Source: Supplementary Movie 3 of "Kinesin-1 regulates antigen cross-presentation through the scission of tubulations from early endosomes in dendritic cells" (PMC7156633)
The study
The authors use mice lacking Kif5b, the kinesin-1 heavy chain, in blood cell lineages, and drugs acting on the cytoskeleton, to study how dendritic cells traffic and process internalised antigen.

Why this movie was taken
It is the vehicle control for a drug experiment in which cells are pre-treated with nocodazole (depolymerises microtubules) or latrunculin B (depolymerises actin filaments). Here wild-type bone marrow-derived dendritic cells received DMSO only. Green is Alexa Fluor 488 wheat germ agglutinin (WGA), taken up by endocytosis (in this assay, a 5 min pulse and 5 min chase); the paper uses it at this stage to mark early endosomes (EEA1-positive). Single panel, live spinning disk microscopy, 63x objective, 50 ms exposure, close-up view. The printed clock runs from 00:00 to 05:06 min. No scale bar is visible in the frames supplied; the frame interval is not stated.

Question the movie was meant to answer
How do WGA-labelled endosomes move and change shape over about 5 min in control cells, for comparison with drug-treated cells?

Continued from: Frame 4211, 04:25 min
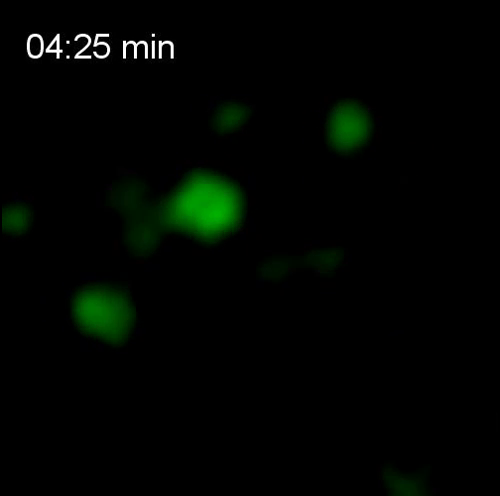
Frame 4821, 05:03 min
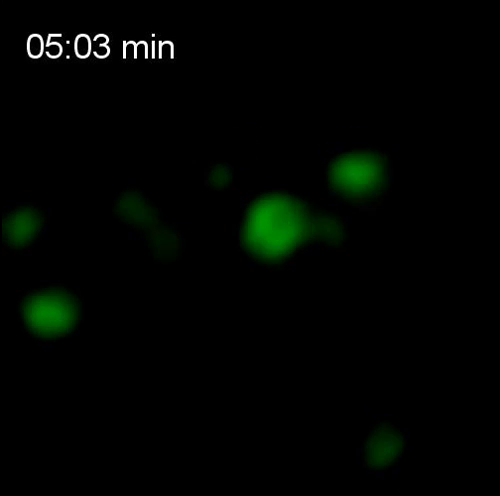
The large endosome reverses direction and leaves its dim bulb behind. Until about 04:50 it creeps bulb-first, with the two-lobed bulb pressed against it; after 04:54 it moves quickly the other way. By 04:57 the bulb trails as a bent tubule whose thin link breaks, and by 05:03 it stands apart as a dim dumbbell that has briefly looked like two puncta on the way. This fits a switch to opposing motors that stretched the connection until it broke or underwent scission. The bulb's persistently lower load still favours docking over mixing. The other bright endosome moves the opposite way by 04:57.

The dim two-lobed endosome switches between a rod and two puncta many times until 04:50, so a thin neck or tether between two bodies fits better than one fission. Its inner part lies against the large endosome by 04:52. Its outer part stays separate until 04:57, then is caught on a thread at 04:58 that thickens into a stout tubule by 05:00, shortens and swings round to the leading side by 05:03. The new outgrowth is therefore probably this captured endosome rather than freshly pulled membrane, although both may contribute. The large endosome's bright curved rim around a dimmer patch again fits a lumen. The round upper endosome swings inward by 04:50, then back, and touches the large one at 05:02, consistent with bidirectional transport.

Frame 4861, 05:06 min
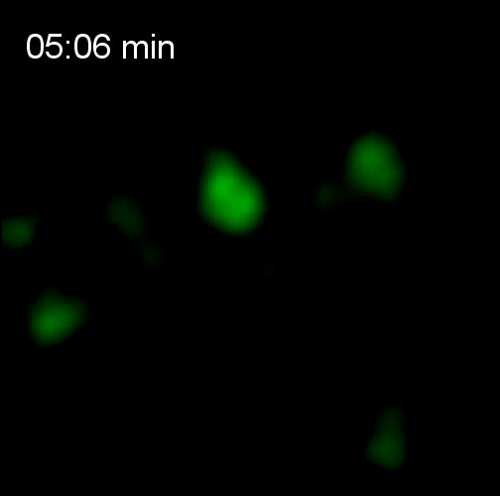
The large endosome reverses again, dropping its newest outgrowth and joining a small endosome ahead of it. By 05:04 its link to the outgrowth thins and breaks, while its opposite side reaches the dim punctum. Within about a second the separate punctum is gone and that pole is a narrow lobe, which broadens and stays bright to 05:06. The punctum's disappearance at the contact fits fusion better than the earlier docking with dim partners. The brightening does not add to the case: the large body gains several times more signal than the punctum ever carried, so a change of focus or a coincident motor-drawn taper must explain most of it. A switch between opposing microtubule motors probably drives the reversal.

The dropped outgrowth becomes a free punctum, through scission or undocking, and nears the round endosome, with only faint signal between them by 05:06. The dim dumbbell stays separate with a very faint waist. Two other endosomes draw out tapered poles, suggesting local pulling. The control endosomes thus remain motile and deformable to the end, the baseline against which loss of microtubules or actin can be judged.

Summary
Early endosomes sort endocytosed cargo while motors and actin act on their membranes. In this DMSO-treated dendritic cell, WGA-loaded endosomes were unequal in size and load from 00:00 and kept moving, deforming and changing partners until 05:06. Small bodies separated from larger ones through necks that could be followed to the break at about 00:03, 01:27, 02:56 and 02:59. Others touched the large endosome and vanished, as in fusion, at 00:16 and 05:04. The large endosome divided or undocked at 00:52; its partner bridged to another endosome at 00:57, returned by 01:01–01:04 and left again by 01:09. By 01:45 several endosomes formed a four-armed network, which broke up from 01:47; by 02:29 others were linked end to end, and that chain was largely gone by 02:47. One dim bulb linked the large endosome to a neighbour again and again from 03:55 to 04:20, at one point hanging from the neighbour alone. Between 04:50 and 05:06 the large endosome reversed direction twice and left the bulb behind. Bursts, pauses and drawn-out poles fit opposing microtubule motors, known from other cells (PMC9845747), but neither motors nor filaments were labelled here. Total lectin signal fell to about 40% over the movie, as bleaching would do, so brightness can be compared between endosomes at one time but not across minutes.

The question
The movie answers the descriptive question clearly. Control endosomes alternate pauses with fast runs, sometimes reversing. They stretch into tapers and tubules, then round up within seconds (00:09–00:12, 03:23–03:30). They also join and part repeatedly (00:52–01:09, 01:41–01:55, 03:55–04:20). The mechanism is answered only partly: fission, fusion, docking and focus changes often look alike in one label and one plane. Without a scale bar, speeds cannot be given. In the companion movies the endosome pattern stays in place far more: after about 10 s the overlap of bright area with its earlier position is about 15% here and 41% in an untreated wild-type movie, against 77% with nocodazole and 56% with latrunculin B. That direction fits a need for microtubules and, less strongly, actin, but it is one close-up each, with different endosome crowding and no correction for drift, so many cells must be measured.

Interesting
First, contacts often end with brightness still unequal, as in the lobe held by the flank endosome (01:49–02:06), and the endosome that revisited its partner carried about the same signal before and after (00:55–01:09). This could mean docking or kiss-and-run fusion that limits net cargo transfer. I am moderately confident of the inequality, less of the cause. Two differently coloured WGA pulses, or a photoactivatable cargo, imaged fast in 3D would test exchange.

Second, parted bodies often return to the same partner (00:52–01:04, 01:41–01:44, 01:55–02:03), suggesting a thin membrane tether. Confidence is low to moderate, because opposing motors on a shared track could do this alone. Super-resolution imaging with a membrane dye, correlative electron microscopy or laser cutting of the gap could decide.

Third, the large endosome intermittently shows a bright curved rim around a dimmer centre (00:12, 00:21, 01:13, 05:03), suggesting a lumen lined by lectin-bound membrane. Confidence is low to moderate, since a curled tubule would look similar. Co-loading a fluid-phase dextran and taking z-stacks would separate these, and could show whether soluble antigen and membrane-bound lectin sort differently.

